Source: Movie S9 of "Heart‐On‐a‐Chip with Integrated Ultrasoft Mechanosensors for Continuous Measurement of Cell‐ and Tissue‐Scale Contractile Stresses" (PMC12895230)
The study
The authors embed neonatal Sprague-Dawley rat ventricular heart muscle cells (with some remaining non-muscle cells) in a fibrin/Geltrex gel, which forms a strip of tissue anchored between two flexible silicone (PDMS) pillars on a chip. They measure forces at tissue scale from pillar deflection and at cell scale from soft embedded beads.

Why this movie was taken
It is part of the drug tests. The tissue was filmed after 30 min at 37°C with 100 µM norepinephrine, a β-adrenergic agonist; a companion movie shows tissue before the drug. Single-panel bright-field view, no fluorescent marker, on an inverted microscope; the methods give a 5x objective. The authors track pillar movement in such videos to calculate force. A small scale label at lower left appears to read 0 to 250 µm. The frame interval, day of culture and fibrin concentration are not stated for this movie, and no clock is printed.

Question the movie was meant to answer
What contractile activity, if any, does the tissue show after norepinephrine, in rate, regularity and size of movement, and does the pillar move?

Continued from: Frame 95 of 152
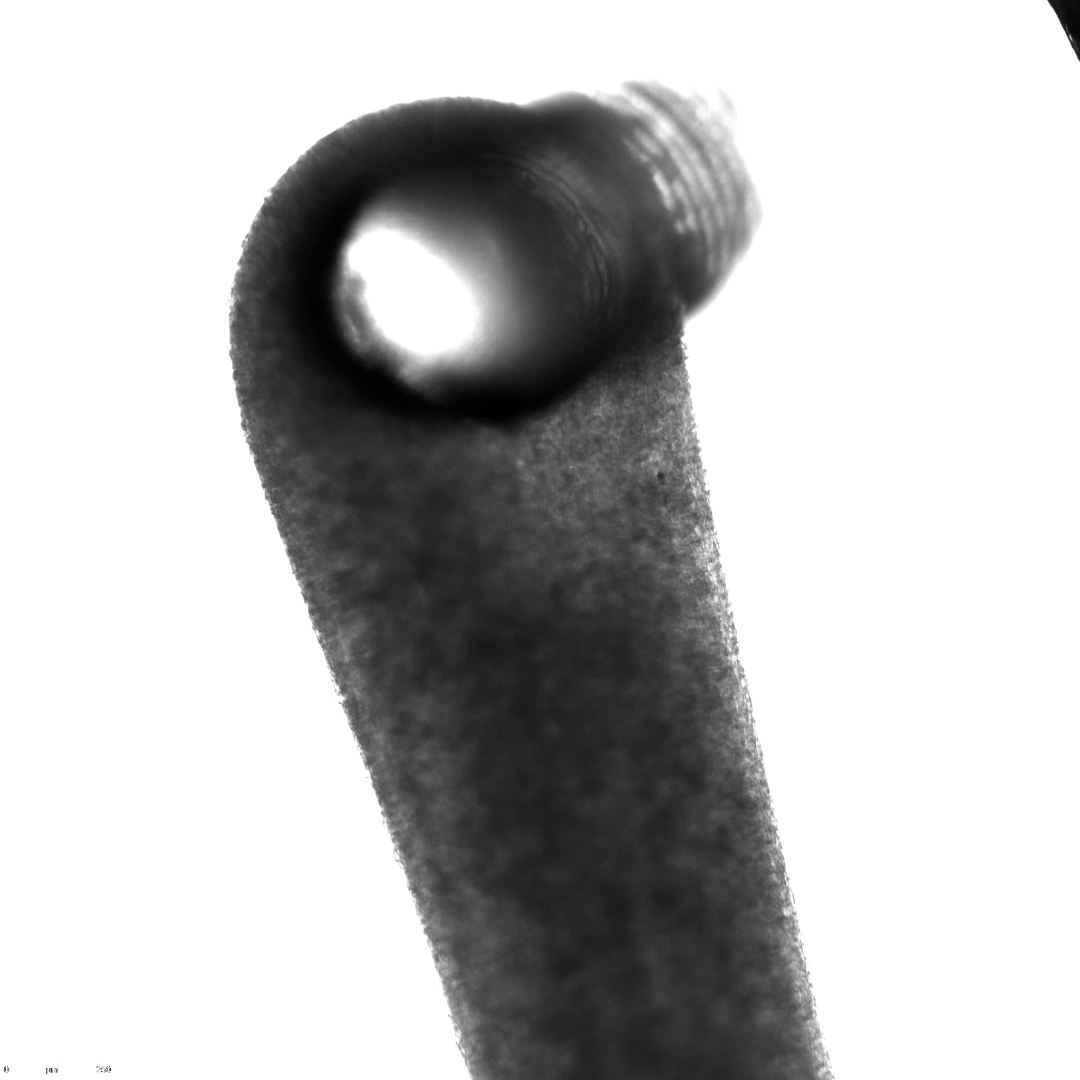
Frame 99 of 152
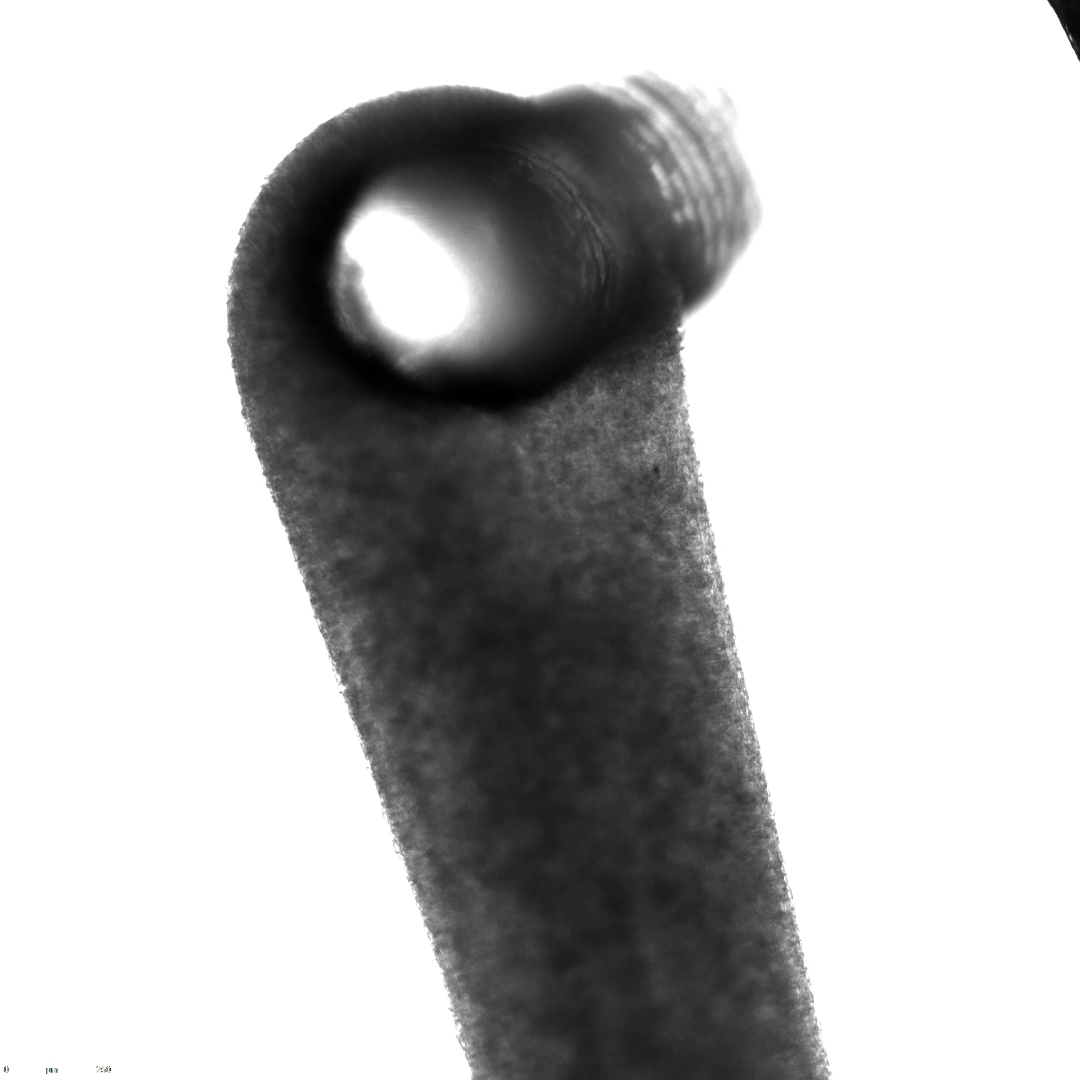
The heart muscle strip relaxes from its fourth beat and re-lengthens. By frame 97 the tissue cap and pillar have recovered about half or more of their travel. They recoil most of the remaining distance by frame 98, then barely move. The return, roughly 30–35 µm, is similar to the inward pull, and the dark spot below the pillar again moves only about two-thirds as far, so the strip is stretching along its length.

From onset to near-complete recoil takes about five frames, as before, so gaps of 25, 34 and 30 frames all end in much the same twitch. The myocytes are probably clearing calcium at a similar pace each time, with the pillar's recoil pulling them back to length.

Calcium-overloaded myocytes can show small aftercontractions soon after a beat in other work. None was visible after earlier beats, but the pause after this one has only just begun. That argues against marked overload without revealing whether norepinephrine sped relaxation.

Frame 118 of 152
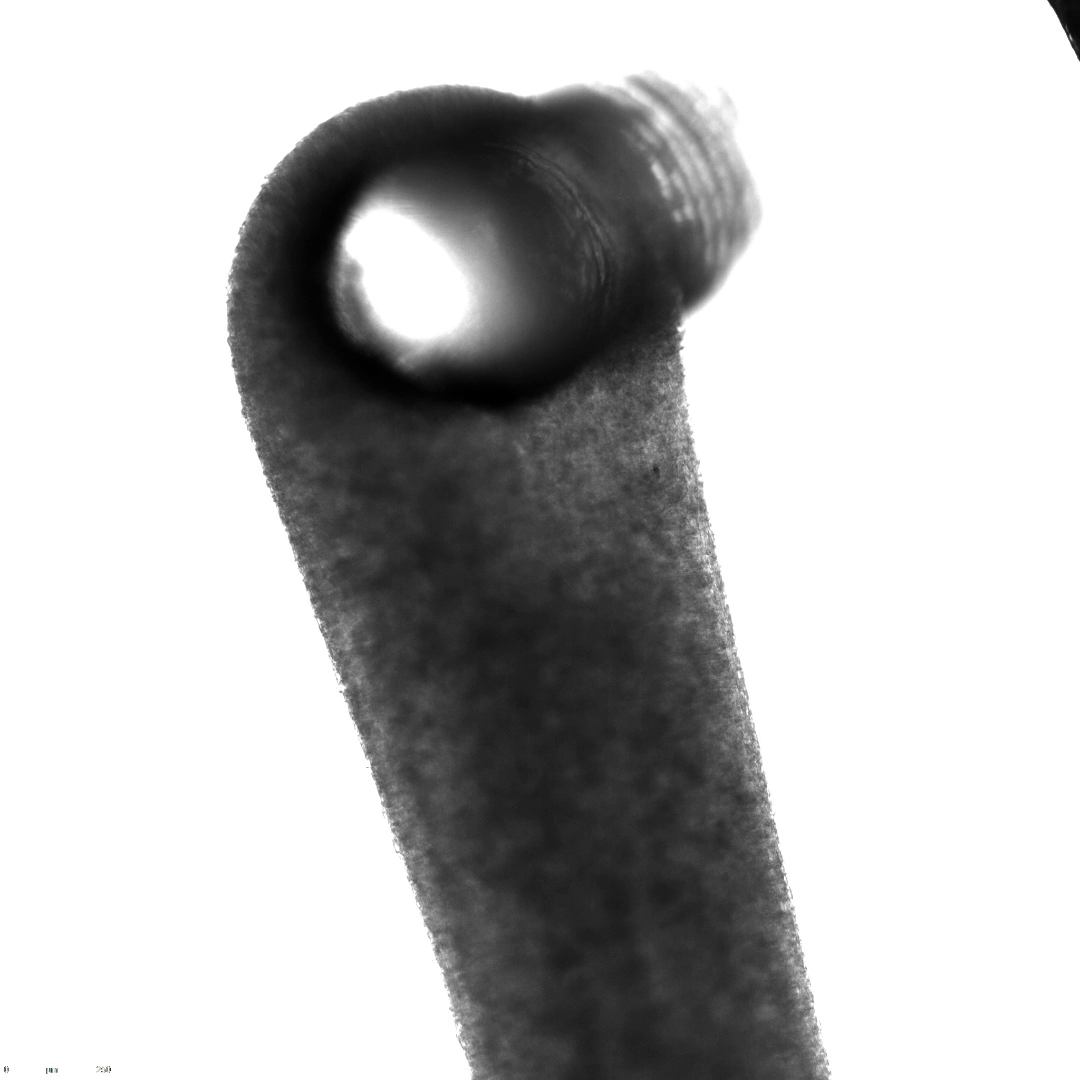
The heart muscle strip stays in diastole after its fourth beat. The tissue cap, pillar and dark spot in the muscle below hold their positions from frame 99 onward, with any remaining recoil too small to separate from frame-to-frame flicker. The tissue has therefore returned to the same rest length after four beats, with no visible build-up of resting tension.

No aftercontraction appears in this pause, which extends the argument against marked calcium overload to the fourth beat. A very brief or local one could still escape notice in bright field. Myocytes are probably keeping calcium low while the triggering cells drift toward threshold.

About 25 frames have passed since the fourth onset, equal to the shortest interval, 25, but short of 30 and 34. The fifth beat is not late, but it has not come early as the second beat did. If a main pacemaker keeps a pace near 30 frames, it is due about five frames from now.

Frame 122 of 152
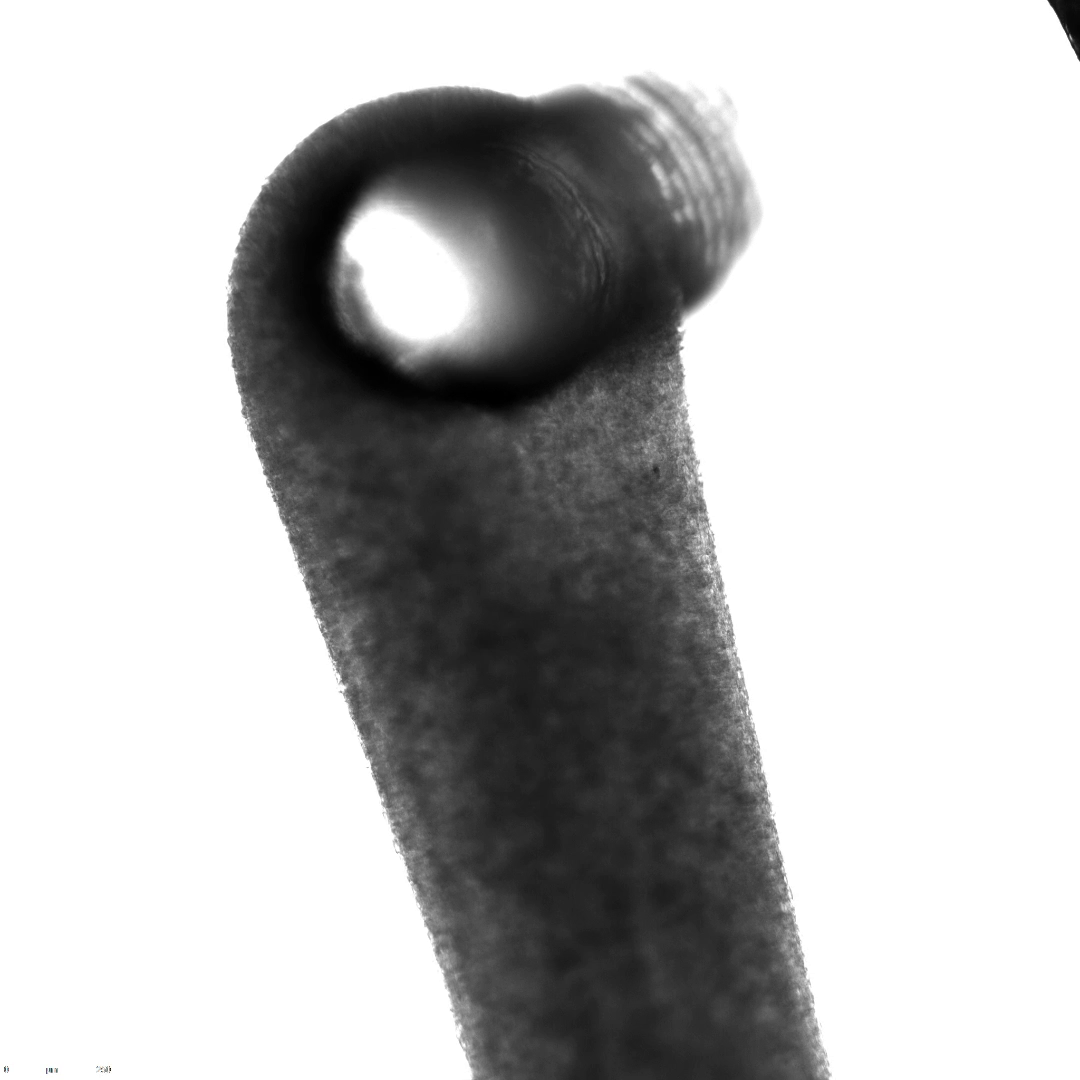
The heart muscle strip stays in diastole until frame 121, with the tissue cap, pillar and dark spot in the muscle below holding their rest positions. At the current frame the outer edge of the cap and the muscle farther down the strip have both moved about 2–3 µm toward the out-of-view anchor, but the pillar opening shows no clear shift. Matching movement at both sites makes this probably the very start of the fifth beat, with the tissue taking up slack before the post bends, as at the fourth onset.

About 29 frames have passed since the fourth onset, so the pause has outlasted the shortest interval, 25, and nearly equals the third, 30. The first interval still looks like the odd short one, followed by a pause that made up for it, with the triggering cells probably taking close to 30 frames to reach threshold in the other cycles. The rhythm therefore shows no progressive acceleration within this recording, which says nothing about whether norepinephrine had raised the rate before filming.

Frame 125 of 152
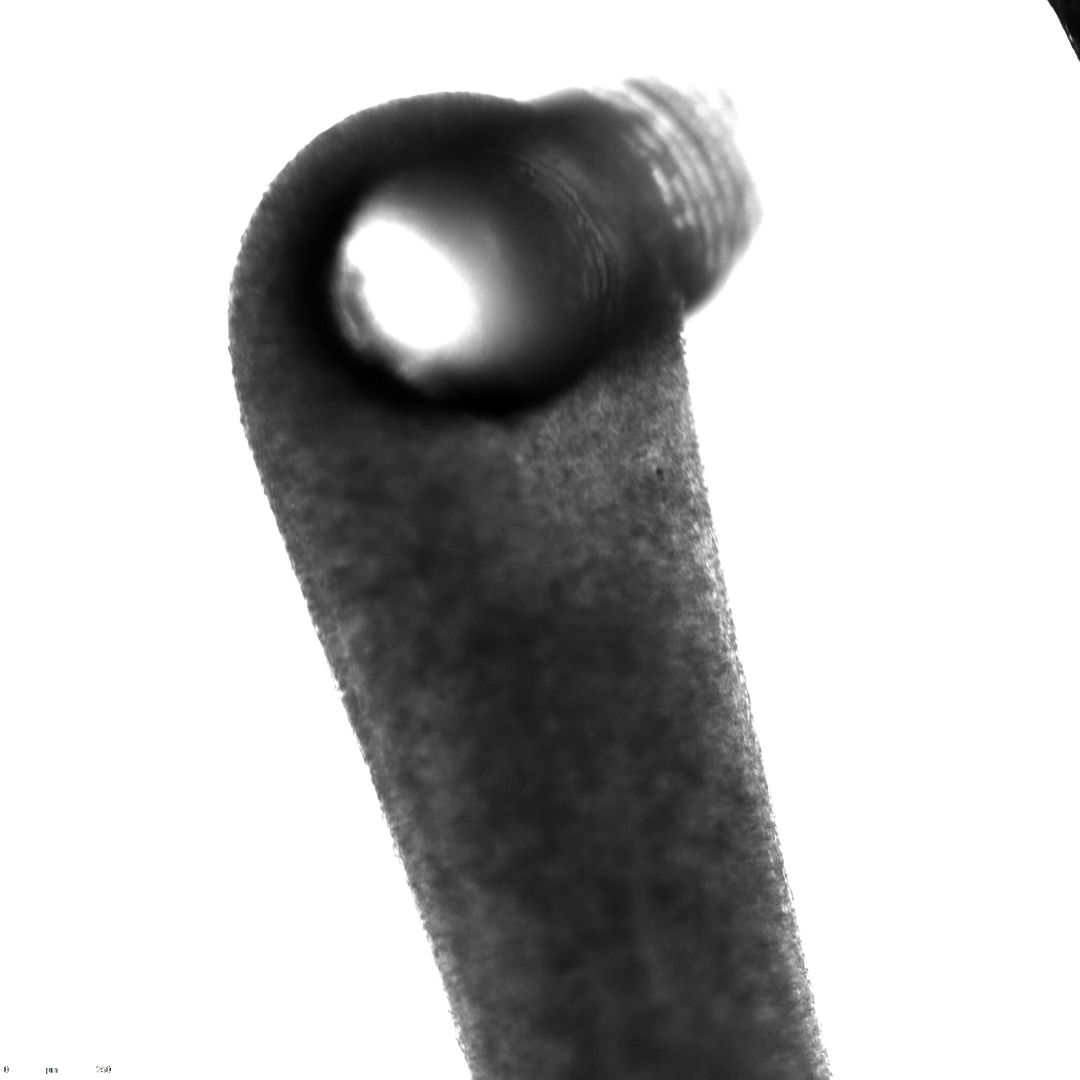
The heart muscle strip fires its fifth beat and is now partway through relaxation. The tissue cap and pillar make most of their travel toward the out-of-view anchor by frame 123 and peak at frame 124. By the current frame they have already recoiled by a third to a half, and muscle farther down the strip by more, as calcium probably falls and cross-bridges detach. The faint shift at frame 122 was therefore the very start of this upstroke.

The fourth onset-to-onset interval is about 29 frames, after 25, 34 and 30. The last two gaps nearly match, and the first two sum to 59, about twice as long. The timing therefore fits a nearly regular pace of 29–30 frames with one early second beat and a compensating pause, better than broad scatter or a slow acceleration.

Peak travel is again roughly 30–35 µm, and the dark spot below the pillar moves about two-thirds as far. Recruitment and force transmission thus look steady, without showing how norepinephrine changed either.

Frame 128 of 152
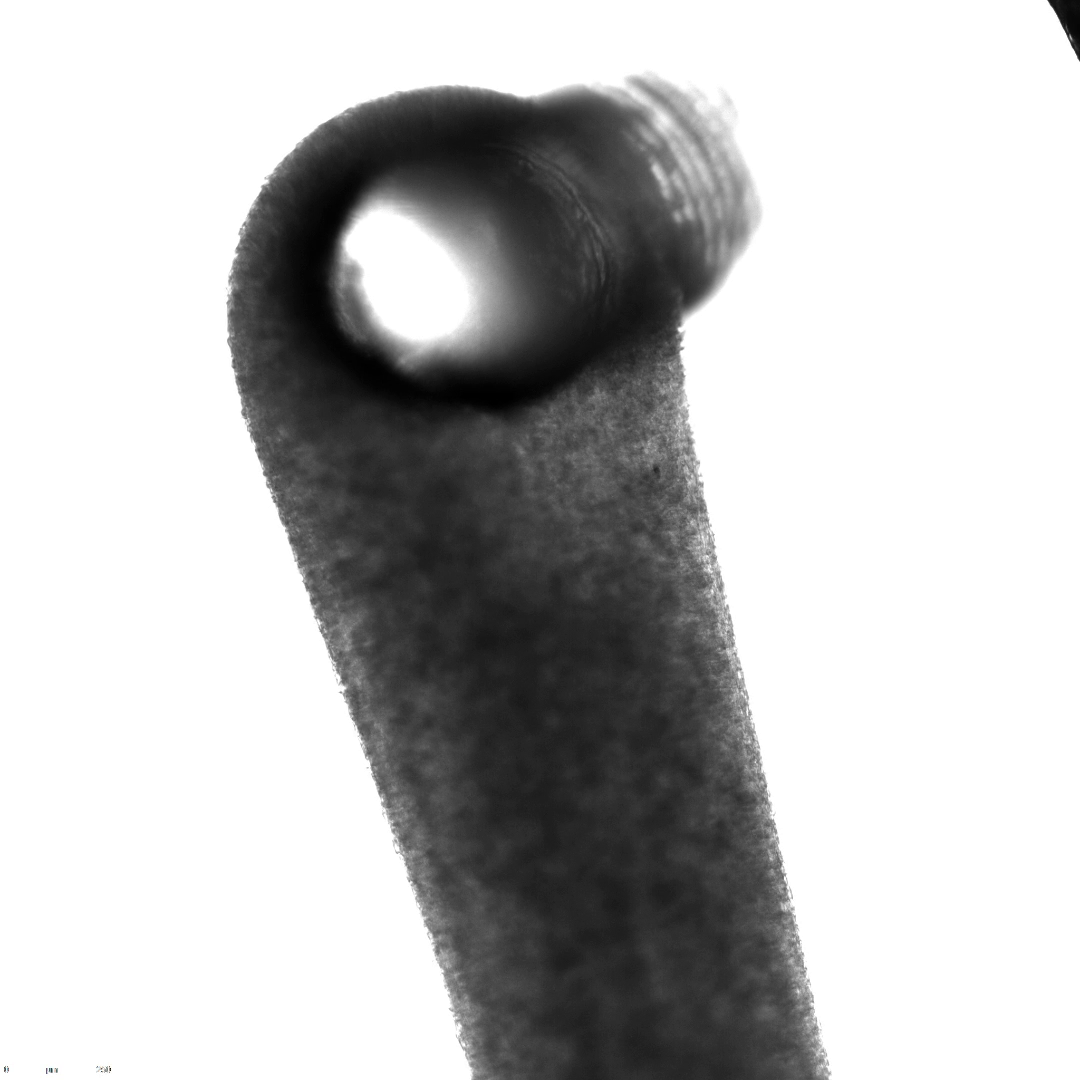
The heart muscle strip finishes relaxing from its fifth beat and re-lengthens. By frame 127 the tissue cap and pillar have recovered over four-fifths of their peak travel away from the out-of-view anchor, and by the current frame they are within about 2 µm of rest. Roughly half of the recoil was already done at frame 125, so the movement since then is about 15–20 µm of a full return of 30–35 µm. The dark spot below the pillar shifts less, so the muscle is again stretching along its length.

From onset to near-complete recoil takes five or six frames, close to the earlier beats. Five twitches, four of them after gaps of 25, 34, 30 and 29 frames, thus relax in much the same way. Calcium removal and cross-bridge detachment probably keep a steady pace, helped by pillar recoil, while the variability stays in the triggering. Relaxation shows no progressive slowing, but without a baseline this cannot be credited to norepinephrine.

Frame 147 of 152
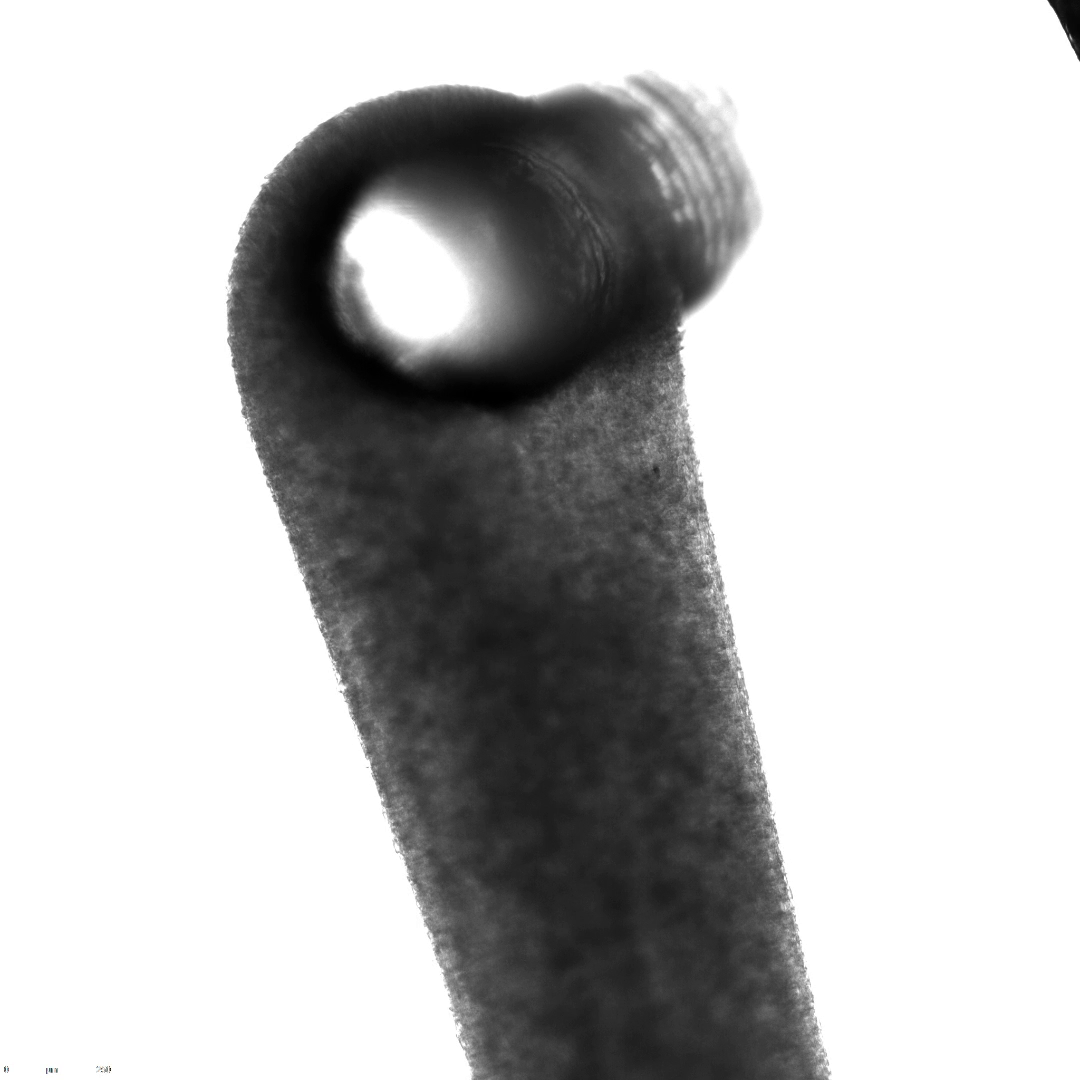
The heart muscle strip is back in diastole after its fifth beat and stays there. The tissue cap, pillar and dark spot in the muscle below hold their positions from frame 128 onward, apart from a slow settling of one or two micrometres, which probably reflects the matrix and pillar relaxing viscoelastically.

The muscle has now returned to the same rest length after all five beats, so resting tension is not visibly ratcheting up. Nor is there an aftercontraction or full-size extra beat, which again argues against marked calcium overload at this norepinephrine dose, though weak local calcium release would go unseen.

About 25 frames have passed since the fifth onset, matching the shortest gap but not the others of 29–34. The triggering cells are probably still drifting toward threshold. If the pace of 29–30 frames holds, a sixth beat is due just as the recording ends; otherwise only four intervals will be left for judging rhythm.

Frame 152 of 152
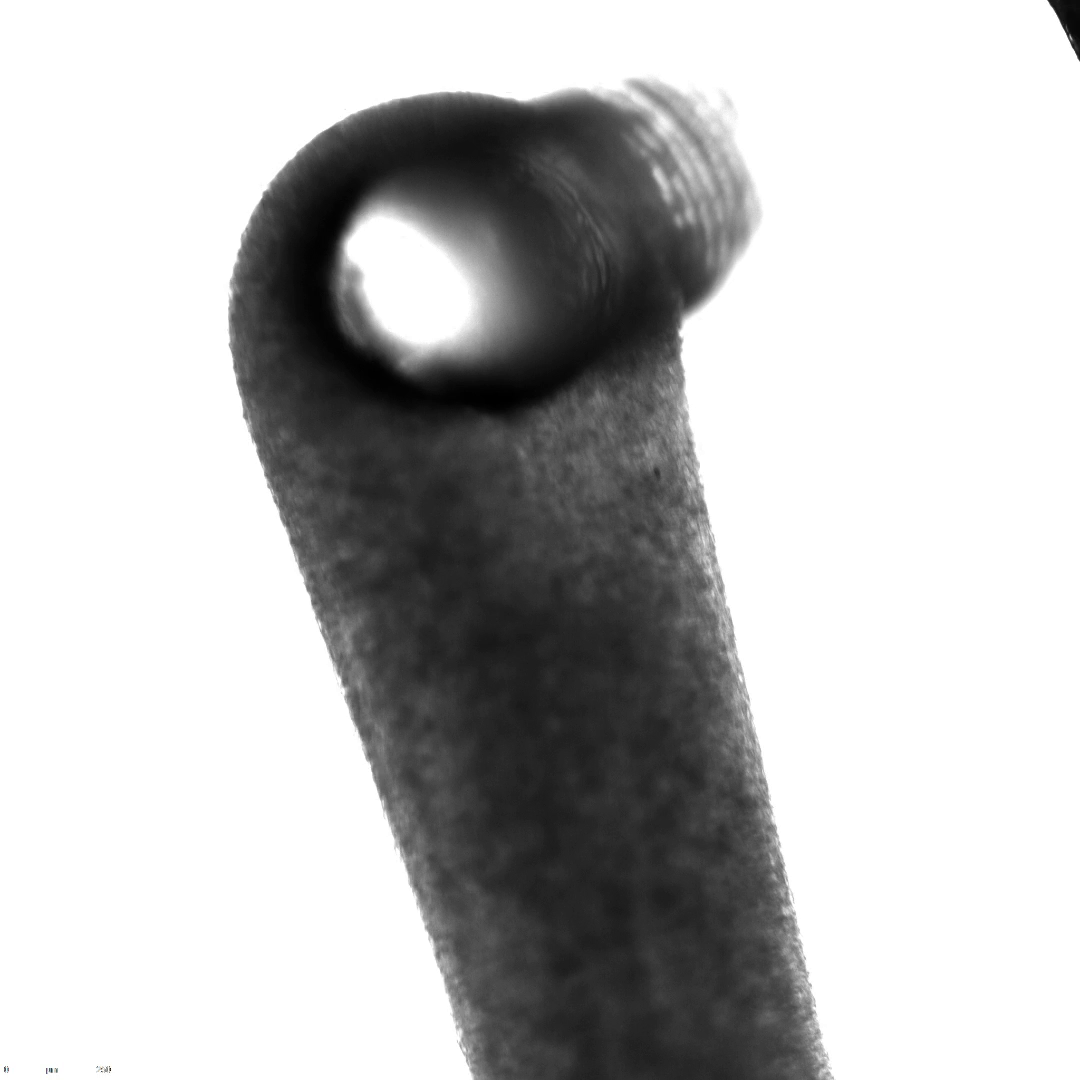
The heart muscle strip fires its sixth beat just as the recording ends. The muscle is at rest through frame 151. By the current frame the tissue cap has shifted roughly 15–20 µm toward the out-of-view anchor, and the muscle farther down the strip about as far, while the pillar's opening has followed by only about 10 µm and the dark spot below it by less. Texture smeared along the strip suggests the myocytes are caught mid-shortening, so this beat's peak and relaxation go unseen.

The fifth interval is about 30 frames, after 25, 34, 30 and 29. The second beat stands out as roughly four or five frames early, and the pause after it returns the muscle to its earlier schedule; all the other beats fall close to an even pace of 29–30 frames. An extra focus beside a steady main pacemaker would explain this, though one such beat could also be chance variation.

After norepinephrine, then, the tissue remains excitable and moves the pillar in discrete beats that are nearly regular apart from one. The five completed twitches are similar in size and relax fully, arguing against fibrillation-like activity or progressive contracture. Whether the drug changed rate or force needs the pre-drug movie and frame interval.

